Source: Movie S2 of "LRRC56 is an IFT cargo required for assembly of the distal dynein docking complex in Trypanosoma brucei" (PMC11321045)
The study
The authors investigate what LRRC56, a protein needed for normal ciliary motility, does in the flagellum of this protist, and how it relates to intraflagellar transport (IFT), the system that carries material along flagella, and to the outer dynein arms and their docking complexes.

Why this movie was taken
It is the second two-colour example, accompanying Supplemental Figure S1. A live cell in a wild-type background carries two proteins tagged at their own genes: tdT::IFT81 (red fluorescent tag, shown magenta), a classic IFT marker, and mNG::LRRC56 (green). Cells with one flagellum and a visible LRRC56 signal were chosen. Three stacked panels show the same view: IFT81 alone in grey (top), LRRC56 alone in grey (middle), merge (bottom). Spinning-disk confocal, both colours imaged simultaneously, 27°C; the methods give 100 ms exposure per frame and 15 s sequences, but no clock is printed and the exact timing of this 109-frame file is unsure. Scale bar 3 µm.

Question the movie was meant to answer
Does LRRC56 move within the flagellum, and if so, how does its behaviour compare with that of IFT81?

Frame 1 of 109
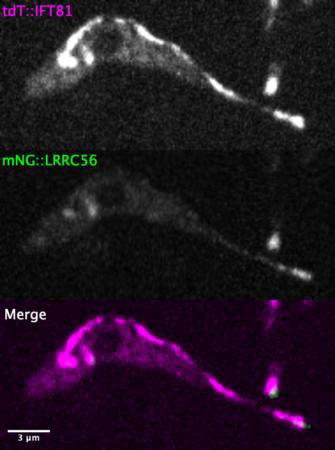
This trypanosome extends one flagellum from a basal body near its posterior end, along the cell body and beyond the anterior end. Its axoneme beats through dynein motors, and outer dynein arms sit on docking complexes fixed to the microtubule doublets. Because flagella make no protein themselves, IFT trains loaded at the base carry material to the tip on kinesin-2 and return on IFT dynein; IFT81 belongs to the IFT-B complex of those trains. The experiment asks whether LRRC56, needed for normal motility, rides these trains, moves independently or stays anchored.

IFT appears well stocked: IFT81 forms a strong pool at the base, elongated stretches separated by dimmer gaps along the flagellum, probably trains, and a bright accumulation at the tip. LRRC56 is distributed differently, concentrated in the last few micrometres, faint more proximally, and weak in the cytoplasm. A neighbouring flagellum carries both proteins in one bright patch, probably its tip. LRRC56 slightly overshoots IFT81 distally, though a small channel offset could explain that. Both proteins also mark a second spot beside the base, perhaps another basal structure or an autofluorescent compartment. Shared location does not establish shared transport; a still image cannot separate a moving fraction from an anchored one.

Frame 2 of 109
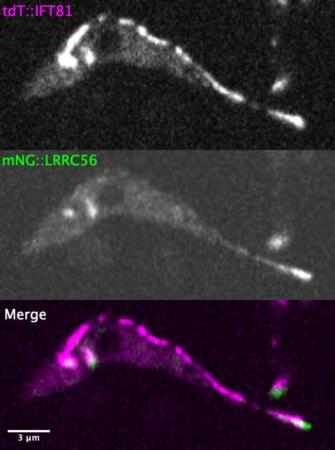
IFT81 redistributes along the flagellum within a single frame while its base and tip pools stay put, as expected if trains are travelling between a loading site and a turnaround site. The long proximal stretch breaks up, leaving a gap near the bend. Farther out, the stretch before the last gap now reaches slightly closer to the tip, probably because an anterograde train advanced, although one step cannot identify individual trains or exclude merging retrograde ones.

LRRC56 stays concentrated in the distal few micrometres, with no discrete particle that can be followed. Its apparent rise is not recruitment, because the background outside the cell brightens too. The neighbouring flagellum's tip shifts slightly, probably by beating or drift, and keeps its LRRC56 patch. LRRC56 is displaced in a similar direction from IFT81 at the tip and beside the base, strengthening the case that channel offset contributes to the overshoot. So IFT appears active, but whether LRRC56 rides it remains open.

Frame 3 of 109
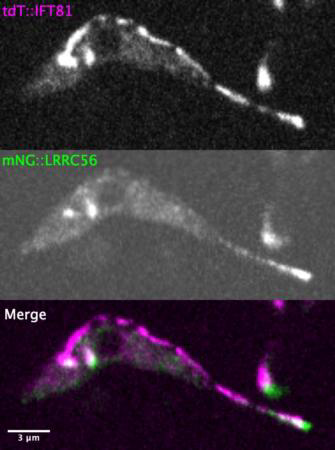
IFT81 trains appear to keep moving outward. The stretch whose front advanced in the previous interval moves again, by about a third of a micrometre toward the tip, and a new gap opens behind it. Its position relative to the cell body barely changes, so this is redistribution along the axoneme rather than bending. Two steps in the same direction strengthen the case for kinesin-2-driven anterograde transport. The tip accumulation also shortens on its proximal side, perhaps as trains arrive and pack together, though train departure could look similar.

LRRC56 does not visibly follow that shift. It keeps its distal gradient, and a faint patch beneath the advancing train stays roughly in place, favouring a mainly anchored pool without excluding weak cargo.

The neighbouring flagellum sweeps sideways, probably beating, and its LRRC56 seems to lie beyond its IFT81. However, each LRRC56 image appears to keep about half of the one before, which also explains why the channel brightens from the start. A moving flagellum therefore leaves LRRC56 where it has just been; with this and a channel offset of about 0.3 µm allowed for, the two proteins largely overlap at the neighbour's tip.

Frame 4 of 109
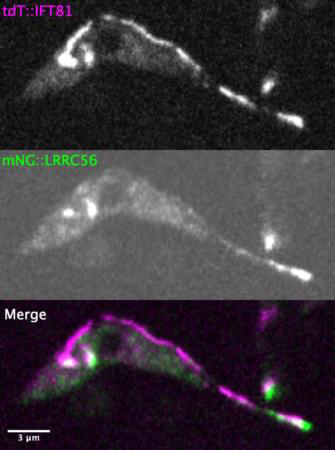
IFT continues outward along the free flagellum: the train followed earlier advances again, its rear by about a quarter of a micrometre and its front by somewhat more. With both ends shifting tipward for another interval, kinesin-2-driven transport becomes the most likely explanation. Behind it, the gap at the anterior end of the cell body widens because the next stretch now ends farther back, perhaps a retrograde train or dim material becoming undetectable. Closer to the base, two stretches join, so train identities there are uncertain.

The faint IFT81 between the leading train and the tip pool disappears, probably absorbed by one of them. LRRC56 still marks that stretch, and its weaker proximal patch barely moves while IFT81 slides past. This independence favours most distal LRRC56 being bound to the axoneme, though a small transported fraction could be hidden.

In the moving neighbour, LRRC56 overlaps IFT81 more than before but still extends beyond it.

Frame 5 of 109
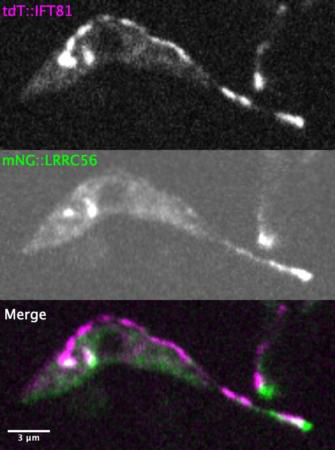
IFT trains regroup along the whole flagellum while LRRC56 holds its distal pattern. Just beyond the cell body, the IFT81 stretch I had been following resolves into two shorter pieces. Its rear edges slightly tipward, but its front now ends about a third of a micrometre farther back, so it was probably several closely spaced trains, and my single-train reading was too simple. Along the cell body, IFT81 also divides into shorter stretches. The bright part nearest the anterior end now stops nearly a micrometre farther back, with dim signal beyond it, which fits retrograde traffic or trains spreading out.

LRRC56 keeps its bright distal segment and, beneath the dividing IFT81, its weaker patch stays nearly in place. This further favours an anchored majority.

The neighbouring flagellum moves again, exposing more IFT81 along its shaft. LRRC56 sits beyond and beside the IFT81 end, perhaps on a curved tip, although any delay between channels would mimic this during rapid movement.

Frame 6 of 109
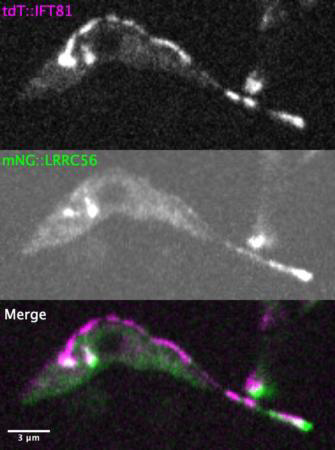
IFT again carries trains outward, and the two IFT81 pieces beyond the cell body now behave as separate trains. Each advances about 0.3 µm toward the tip, and a clearer gap opens between them, supporting the earlier correction from one train to several. If frames are 0.1-0.14 s apart, this is roughly 2-3 µm/s, near the kinesin-2-driven speeds known in trypanosomes. The tip accumulation extends faintly backward by a similar distance while its distal end stays put. A train may be leaving on IFT dynein, but one interval cannot exclude dim material still arriving.

LRRC56 does not move with either train. Its weaker patch and the start of its bright distal segment hold position as IFT81 slides over them, again favouring an axoneme-bound majority.

The neighbouring flagellum sweeps sideways with its LRRC56 patch. A faint LRRC56 trail where the tip had been has no clear IFT81 counterpart, so motion or timing effects may explain some of the separation there.

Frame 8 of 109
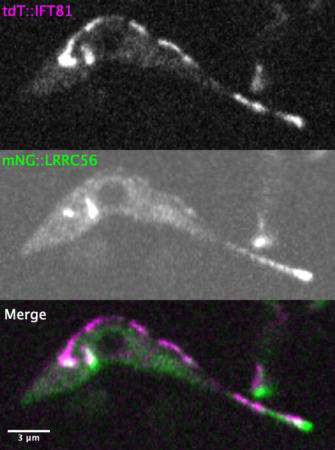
IFT keeps carrying material outward on both the attached and free parts of the flagellum. The two trains beyond the cell body advance together by roughly 0.6-0.8 µm and nearly merge, matching the earlier pace of about 0.3 µm per frame, as expected if kinesin-2 moves them at similar speeds. Along the cell body, an IFT81 stretch shifts its rear about half a micrometre forward and separates from the train behind it. The faint proximal extension of the tip pool is gone, so it more probably was material arriving than a retrograde train departing, as I had suggested.

LRRC56 again holds its distal pattern while the trains slide over it. A faint LRRC56 spot overlaps the IFT81 stretch near the anterior end of the cell body, but it has kept the same place on the flagellum since the first frames, so it is more probably bound there than riding as cargo.

The neighbouring flagellum now looks narrower. LRRC56 seems to cap its IFT81-labelled shaft, but signal carried over from earlier LRRC56 frames accounts for much of the separation. LRRC56 is still strongest toward the end of that flagellum, so distal enrichment there is possible but not shown by the cap.

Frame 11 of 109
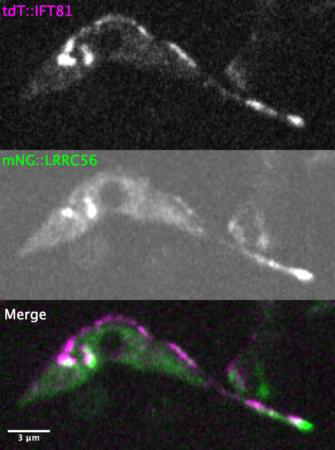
IFT keeps delivering material outward, and for the first time LRRC56 may be moving with it. Beyond the cell body, the IFT81 train's rear advances steadily, by nearly 1 µm over three frames, again about 0.3 µm per frame, while the tip pool contracts from its proximal side. The faint proximal edge of LRRC56 retreats tipward over the same stretch, and a brighter LRRC56 spot now lies near the train's front. This weakens my claim that the weak patch is stationary: a small fraction probably rides as IFT cargo, although the spot cannot be traced continuously and the bright distal segment stays put, consistent with an anchored majority.

Near the anterior end of the cell body, another train shortens as its rear advances about 0.7 µm and its front lags. Faint LRRC56 still overlaps it.

The neighbouring flagellum sweeps away, leaving LRRC56 at both old and new positions but IFT81 mainly at the new one. The old LRRC56 is probably carried over from the preceding frame, so it does not show protein left behind or separated from IFT81.

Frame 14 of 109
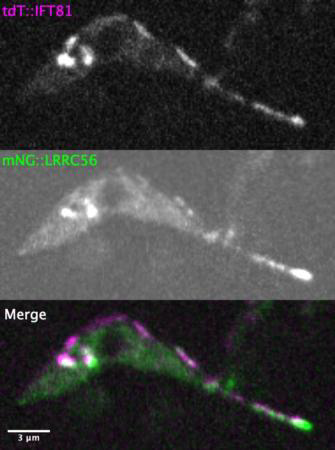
IFT keeps feeding the tip: the train on the free flagellum stretches forward until it nearly joins the tip pool, while its rear hardly moves for two frames and then advances about half a micrometre. That fits trains catching up near the turnaround site. Near the base, an IFT81 stretch separates from the basal pool, perhaps a train departing.

LRRC56 again behaves as largely anchored. Along the train near the cell's anterior end, two weak LRRC56 spots hold position while the IFT81 rear advances about 0.6 µm between them. The beaded LRRC56 beyond the cell body also barely shifts, weakening my suggestion that the earlier spot rode as cargo.

A patch carrying both proteins suddenly appears at the cell's anterior end, but it is probably the neighbour's swinging tip, not a new train. LRRC56 alone remains where that tip was one frame earlier, so a lag between channels probably explains much of their separation there.

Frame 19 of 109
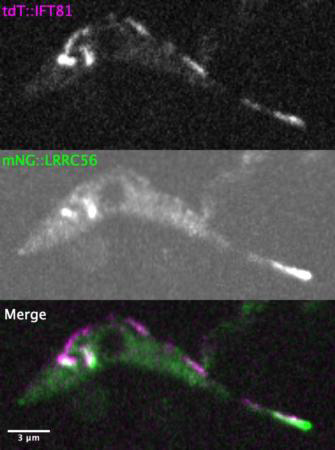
An IFT train reaches the tip region, and this time LRRC56 appears to travel with it. On the free flagellum, the rear of the IFT81 stretch barely moves at first, then closes on the tip, covering roughly 1.5 µm in all, and the proximal edge of LRRC56 follows the same course. The beaded LRRC56 thereby compacts into a shorter, more continuous bright segment while the flagellar tip holds still. I was too quick to call those beads anchored: part of this pool is probably anterograde cargo, with an anchored fraction still possible at the tip. Bleed-through is unlikely to explain it, because bright IFT81 trains elsewhere carry little LRRC56, although a slight change of focus could contribute.

Not every train is loaded equally. A fainter IFT81 train following on the free flagellum has only weak LRRC56, and the train near the cell's anterior end advances more slowly as its LRRC56 spots fade. At the base, an IFT81 stretch lengthens outward by about 1 µm, probably a new train leaving.

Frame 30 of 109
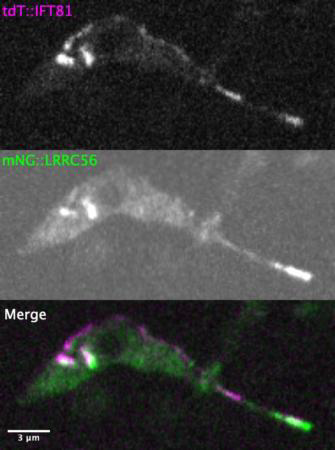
IFT carries one train from the attached flagellum onto the free part, the longest run so far. The bright IFT81 train at the cell's anterior end advances steadily past it, covering about 3 µm in 11 frames without visible reversal. That again gives about 0.3 µm per frame, as expected for kinesin-2. LRRC56 under this train is only a weak thread, and a faint spot near its front does not clearly keep pace, so this bright train carries little LRRC56.

Behind it, on the attached flagellum, a dimmer train moves forward about 1.5 µm, and LRRC56 brightens beneath it and advances with it. This is better evidence for LRRC56 cargo than the brighter train ahead, and it lies well before the free flagellum, away from the crossing neighbour. LRRC56 loading therefore does not simply follow the amount of IFT81. The train's IFT81 also spreads into a dim string, perhaps as trains overlap or leave focus.

At the tip, LRRC56 keeps nearly the same proximal limit, though that end thins late, while IFT81 shortens and dims. LRRC56 is probably retained there while IFT81 disperses, but bleaching of IFT81 along the whole cell weakens that comparison. LRRC56 at the anterior end is probably the neighbour's flagellum crossing.

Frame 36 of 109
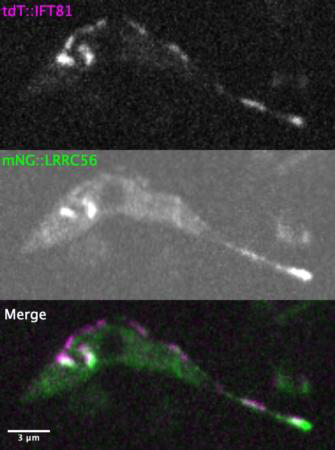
IFT carries the leading train well along the free flagellum: it advances about 1.6 µm in six frames with a short hesitation partway. That averages just under 0.3 µm per frame, so kinesin-2 appears to move it as one unit. LRRC56 now overlaps this train more strongly and stays after the neighbouring flagellum, which crossed here, has moved off. It is probably not just the neighbour's signal, although faint LRRC56 already marked this stretch, so the train may partly be reaching an anchored patch.

The loaded train behind continues along the attached flagellum for about 1 µm, with LRRC56 moving at the same pace beneath it. Here no neighbour interferes, so co-transport is clearer than on the leading train.

At the tip, IFT81 compacts into a shorter spot, while bright LRRC56 withdraws slightly from its proximal side. LRRC56 still extends about 0.3-0.4 µm beyond IFT81 after the channel offset is allowed for, consistent with retention there.

Along the cell body, the dim IFT81 string resolves into separate stretches, suggesting that some trains had blurred or overlapped rather than fragmented. The stretch near the base lengthens outward, probably as new trains depart.

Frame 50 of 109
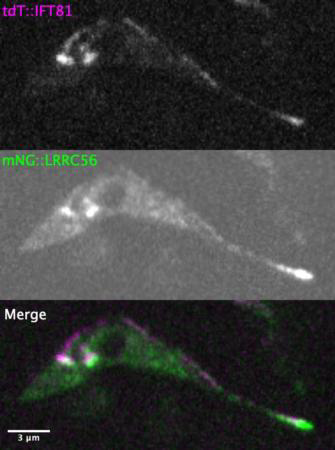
IFT brings the leading train into the tip, and LRRC56 appears to arrive with it. The IFT81 rear advances about 2 µm in seven frames, keeping the kinesin-2-like pace, and joins the tip pool. The LRRC56 patch beneath it moves forward too: the gap separating it from the bright tip segment closes, and the segment lengthens on its proximal side by nearly 1 µm as the train joins. This makes anterograde LRRC56 cargo more likely than the anchored patch I favoured at frame 36.

After arrival, the joined IFT81 pool shortens and dims, while the LRRC56 segment stays bright. LRRC56 is probably unloaded and retained as IFT81 disperses, though no individual returning train is visible here and bleaching or focus may contribute.

The next train runs along the anterior cell body toward the free flagellum at about 0.2 µm per frame, roughly two-thirds of the usual pace. LRRC56 travels with it for most of this run, a thin streak that keeps step with the IFT81 until at least frame 43 and then becomes hard to separate from the edge of the cytoplasm. This train is therefore loaded, which supports LRRC56 riding IFT before it reaches the distal flagellum. Faint LRRC56 beads ahead of it lack bright IFT81, so they could be residual anchored protein or cargo on trains too dim to resolve.

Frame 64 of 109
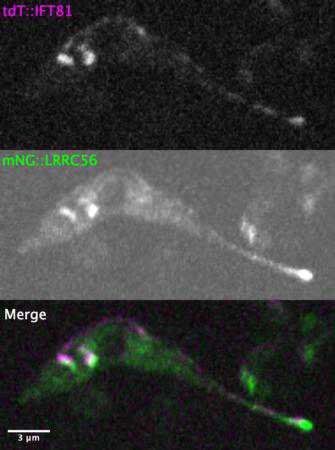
IFT sends the next train most of the way along the free flagellum, and the slow train of the last interval resumes normal traffic. After an uneven start, its IFT81 front advances about 4-5 µm in 14 frames, again roughly 0.3 µm per frame, as expected for kinesin-2. Weak LRRC56 beads, then a thread, overlap this train as it moves. One bead ahead of the train holds nearly still until IFT81 reaches it, so here cargo cannot be separated cleanly from LRRC56 already waiting on the axoneme.

At the tip, IFT81 shrinks to a compact spot and LRRC56's brightest part also shortens, yet LRRC56 stays strong at the extreme end, consistent with retention there. No LRRC56 return is resolved.

Where the attached flagellum bends over the cell body, an incoming IFT81 stretch slows and condenses into a spot that barely moves for about 12 frames, with little LRRC56. This point has been brighter than its surroundings in earlier frames too, so a steep or out-of-focus stretch of flagellum probably concentrates signal there. However, the spot gains more than half its brightness while the rest of the flagellum fades, so trains are probably also held up there.

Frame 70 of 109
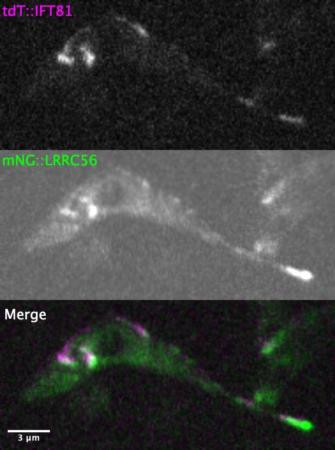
IFT brings another train into the tip, and LRRC56 again appears to arrive with it. On the free flagellum, the IFT81 train's rear advances steadily by nearly 2 µm in six frames, the usual 0.3 µm per frame, and merges with the tip pool. The LRRC56 thread beneath it draws tipward too: the bright distal segment thickens on its proximal side, leaving a dim gap behind. This resembles the earlier delivery near frame 50, but the thread is faint and the neighbour's swinging tip comes close, so it is supporting rather than decisive evidence for LRRC56 cargo retained at the tip.

The next train follows at a slower but steady pace, about 1.3 µm in six frames, with only weak LRRC56 that the nearby neighbour makes hard to judge.

At the bend over the cell body, the IFT81 spot still hardly moves, while IFT81 behind it separates from the basal stretch and extends up to it. A new train is probably queuing there, supporting a stall on top of whatever brightness flagellar tilt or focus adds. No LRRC56 return is visible.

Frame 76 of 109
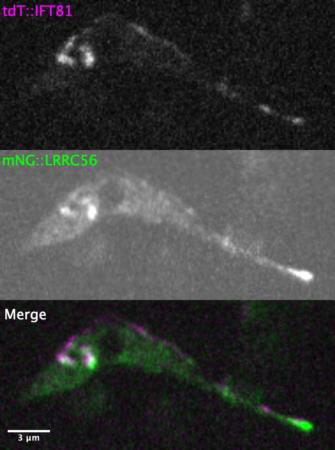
IFT seems to release its queue at the bend over the cell body. The IFT81 spot there holds for about three frames, then dims and stretches forward, leaving a thin string that reaches the anterior half of the cell body by the end. A held train has probably resumed and spread out. However, the string lengthens too fast for one kinesin-2 train, so it likely includes dim trains already ahead, and a focus change could reveal them. Little LRRC56 follows this IFT81.

On the free flagellum, the next train advances about 1.4 µm at a fairly steady pace and comes up close behind the tip pool, which shortens from its proximal side. A faint LRRC56 thread moves up with it across the dim gap behind the bright tip segment, suggesting some co-transport, but the neighbour's flagellum lay close by for several frames, so this evidence is weak. LRRC56 stays brightest at the extreme tip, as expected for retention; the shrinking IFT81 adds little to that argument because IFT81 is fading all along the flagellum. The patch carrying both proteins that brightens near the cell's anterior end could be a loaded train or the neighbour crossing.

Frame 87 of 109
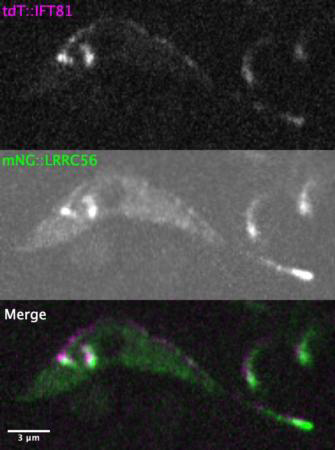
IFT completes another delivery to the tip and then sends a smaller train behind it. The train close behind the tip pool keeps advancing; its front joins the pool within about three or four frames and its rear follows by about frame 85. A faint IFT81 spot then advances along the free flagellum at the usual 0.3 µm per frame. LRRC56 stays bright at the extreme tip, but beads just behind it hold nearly still as IFT81 passes, so some LRRC56 outside the tip is probably anchored or waiting.

From the bend, one dim train continues forward by about 2 µm toward the cell's anterior end, at about 0.2 µm per frame, with LRRC56 not detectable above the cytoplasm. Another IFT81 stretch just beyond the bend lags behind it, so the queue released in parts.

The patch at the cell's anterior end was mainly the neighbour crossing, since it leaves with that flagellum. Later two curved segments carry both proteins, with LRRC56 strongest at their ends. They may be two flagella, or one fast-beating flagellum caught at two positions within an exposure.

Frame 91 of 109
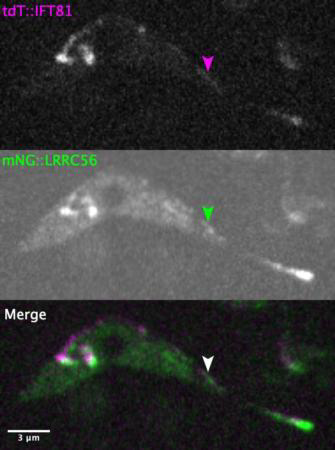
IFT moves a faint train along the anterior part of the attached flagellum, and LRRC56 appears to travel with it. The authors' arrowheads single out this pair in the last two frames. A dim IFT81 streak already lay farther back on the anterior cell body, and is probably the train that had come forward from the bend. It advances a little over 1 µm in four frames, close to the usual 0.3 µm per frame, although the faint signal makes its limits uncertain. By the end, a small LRRC56 spot stands out beside the IFT81 streak and has moved with it. This favours loading onto kinesin-2-driven trains before the free flagellum, while the nearby cytoplasmic LRRC56 limits confidence.

At the tip, IFT81 gains a faint proximal extension, probably small trains arriving, though departure is possible. LRRC56 stays strongest at the extreme end, and its beads join into a more continuous thread over nearly the same stretch, consistent with retention plus some incoming cargo.

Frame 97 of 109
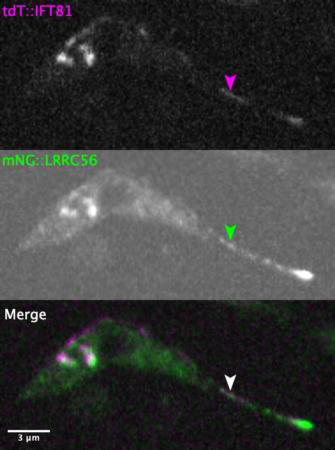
IFT carries the arrowhead-marked train off the cell's anterior end onto the free flagellum, with LRRC56 apparently aboard. The IFT81 streak keeps a similar length and advances about 2 µm in six frames without reversing, the usual kinesin-2-like pace of 0.3 µm or slightly more per frame. A small LRRC56 signal stays with it throughout, the clearest co-movement of a single train onto the free flagellum so far. LRRC56 does brighten bead by bead rather than gliding smoothly, so some fixed spots may lie along its path.

Ahead, LRRC56 spreads into a string of beads across what was a dim gap. One bead barely shifts over the last four frames, as expected if it is anchored or waiting; the new proximal ones could be dim cargo, returning protein or flagellum coming into focus. At the tip, IFT81 loses its proximal extension while LRRC56 stays brightest at the extreme end, again favouring retention there.

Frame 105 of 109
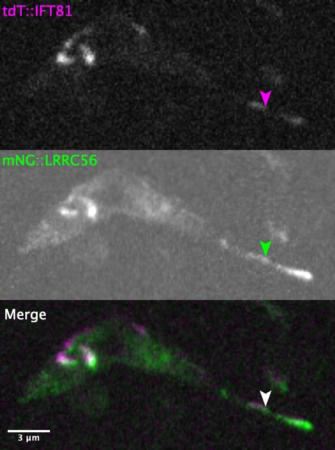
IFT carries the arrowhead-marked train past the middle of the free flagellum, and LRRC56 redistributes with it. The IFT81 streak advances steadily, about 2.4 µm in eight frames without reversing, the usual 0.3 µm per frame. LRRC56 beneath it gathers into a short segment matching the train, and a dim gap opens behind. That favours cargo on a kinesin-2-driven train over a row of fixed spots.

Ahead, the LRRC56 bead I called anchored, and another nearer the tip, keep nearly the same places while LRRC56 fills in between them and the bright distal segment, which therefore looks longer on its proximal side by nearly 1 µm. The beads are probably bound or waiting on the axoneme, and the filling could be cargo on trains too dim to resolve, since IFT81 at the tip changes little. A change of focus could contribute.

Near the cell's anterior end, one LRRC56 spot brightens but stays put without a bright IFT81 partner, perhaps protein left behind or bound to the axoneme. No LRRC56 return is resolved.

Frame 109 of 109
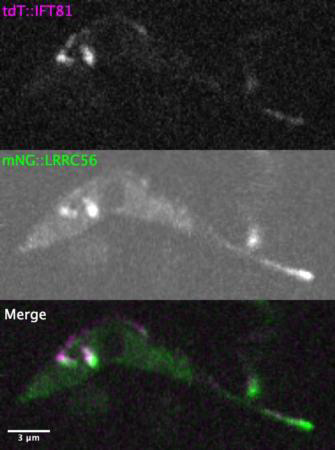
IFT brings the arrowhead-marked train up to the tip pool, with LRRC56 alongside it. The IFT81 rear advances a little over 1 µm in four frames, the usual pace, and by the end its front has met the tip pool, while its rear still lies about 3 µm from the flagellum's end. The LRRC56 segment beneath it closes the gap to the bright distal segment at the same time, leaving one continuous thread that begins close to the train's rear. The neighbour's tip swings close but stays separate. This is the clearest run of a loaded train along the free flagellum, although the movie ends before it is fully absorbed. LRRC56 remains strongest beyond IFT81, consistent with retention.

The LRRC56 spot near the cell's anterior end holds still until frame 107, then gives way to a faint thread. If it was bound there, the binding was not lasting, though a focus change could also blur it. Dim IFT81 nearby may be another train.

Overall, LRRC56 moves in the flagellum: a fraction probably rides some anterograde trains, unevenly loaded, toward a distal pool. That weakens my early view of a mostly anchored protein. IFT81 also shows weak backward movement across the movie as a whole, at about 0.6 µm per frame, as expected for trains returning on IFT dynein. No matching return of LRRC56 was resolved.

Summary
IFT81 marks IFT-B trains that load at the flagellar base and are probably carried to the tip by kinesin-2. In this cell, trains move outward throughout the movie, typically 0.2-0.3 µm per frame, or about 2-3 µm/s if frames are 0.1-0.14 s apart (109 frames, roughly 11-15 s). They merge, separate and vary in pace. A bright train leaves the cell body (frames 19-30) and joins the tip by about frame 47; others arrive around frames 18, 69, 84 and 96. Weaker backward movement of IFT81, about 0.6 µm per frame, is detectable over the whole movie although single returning trains are hard to see; both speeds and their ratio fit trypanosome IFT measured elsewhere, about 2.4 µm/s outward and 4-6 µm/s returning (PMC4015504, PMC4003483). IFT81 slows and accumulates at the bend over the cell body from about frame 52 to 73, then is released in parts. The arrowhead-marked train is followed from about frame 87 until its front meets the tip pool at 108. IFT81 fades to about a sixth along the flagellum and in the cytoplasm, probably from bleaching, so fainter trains may be missed. LRRC56 stays concentrated in the distal few micrometres. A weaker portion is beaded; some of it moves with trains, while other beads hold position for many frames.

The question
The movie answers this partly. LRRC56 does move within the flagellum: a small fraction travels tipward with some IFT81 trains at their pace. The best evidence is the marked train (frames 87-109) and a dimmer train on the attached flagellum (about frames 20-43), where the neighbour does not interfere. Deliveries near frames 36-50 and 64-70 are supporting, and frames 11-19 suggestive. LRRC56 differs from IFT81 in being weak on the brightest train (frames 19-30), held at fixed spots elsewhere, and strongest at the extreme tip, where it reaches about 0.3-0.4 µm beyond IFT81 after the channel offset is allowed for. Each LRRC56 image also seems to keep about half of the preceding one, which smears moving LRRC56 and explains the trails behind the beating neighbour; the fixed spots and the co-moving streaks remain when this is allowed for. Co-movement does not show binding to IFT. IFT81 returns are detectable statistically, but no LRRC56 return was resolved, and exchange at the tip remains unknown.

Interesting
1. LRRC56 stays in the distal segment as trains come and go, and beads behind it sometimes wait (frames 76-87). In trypanosomes, LRRC56 is reported to be restricted to the distal axoneme of growing flagella (PMC12755065), so it may be unloaded and held where docking complexes or dynein arms are still being added, although cells with visible LRRC56 were selected. I am fairly confident of the enrichment, not of binding; the relative loss of tip IFT81 is no argument, because it matches bleaching. Photobleaching the tip and testing detergent-extracted flagella would separate bound from exchanging protein.

2. IFT81 accumulates at the bend (frames 52-87). That point is brighter than its surroundings in nearly every frame, so a steep or out-of-focus segment probably concentrates signal, but it also gains IFT81 while the rest fades, as if trains were held. In the related parasite Leishmania, trains stall mid-flagellum more often when flagella adhere to glass (PMC11148470). My confidence in a real stall is moderate. Fast volumetric imaging with kymographs from many cells would show whether stalls recur there.

3. A spot beside the base carries both signals and keeps nearly two-thirds of its IFT81 signal to frame 109, while flagellar IFT81 falls to about a sixth. It could be an autofluorescent lysosome or a basal protein pool. Its persistence is clear, its identity unknown. Untagged and single-tagged controls, plus lysosome and basal-body markers, would decide.

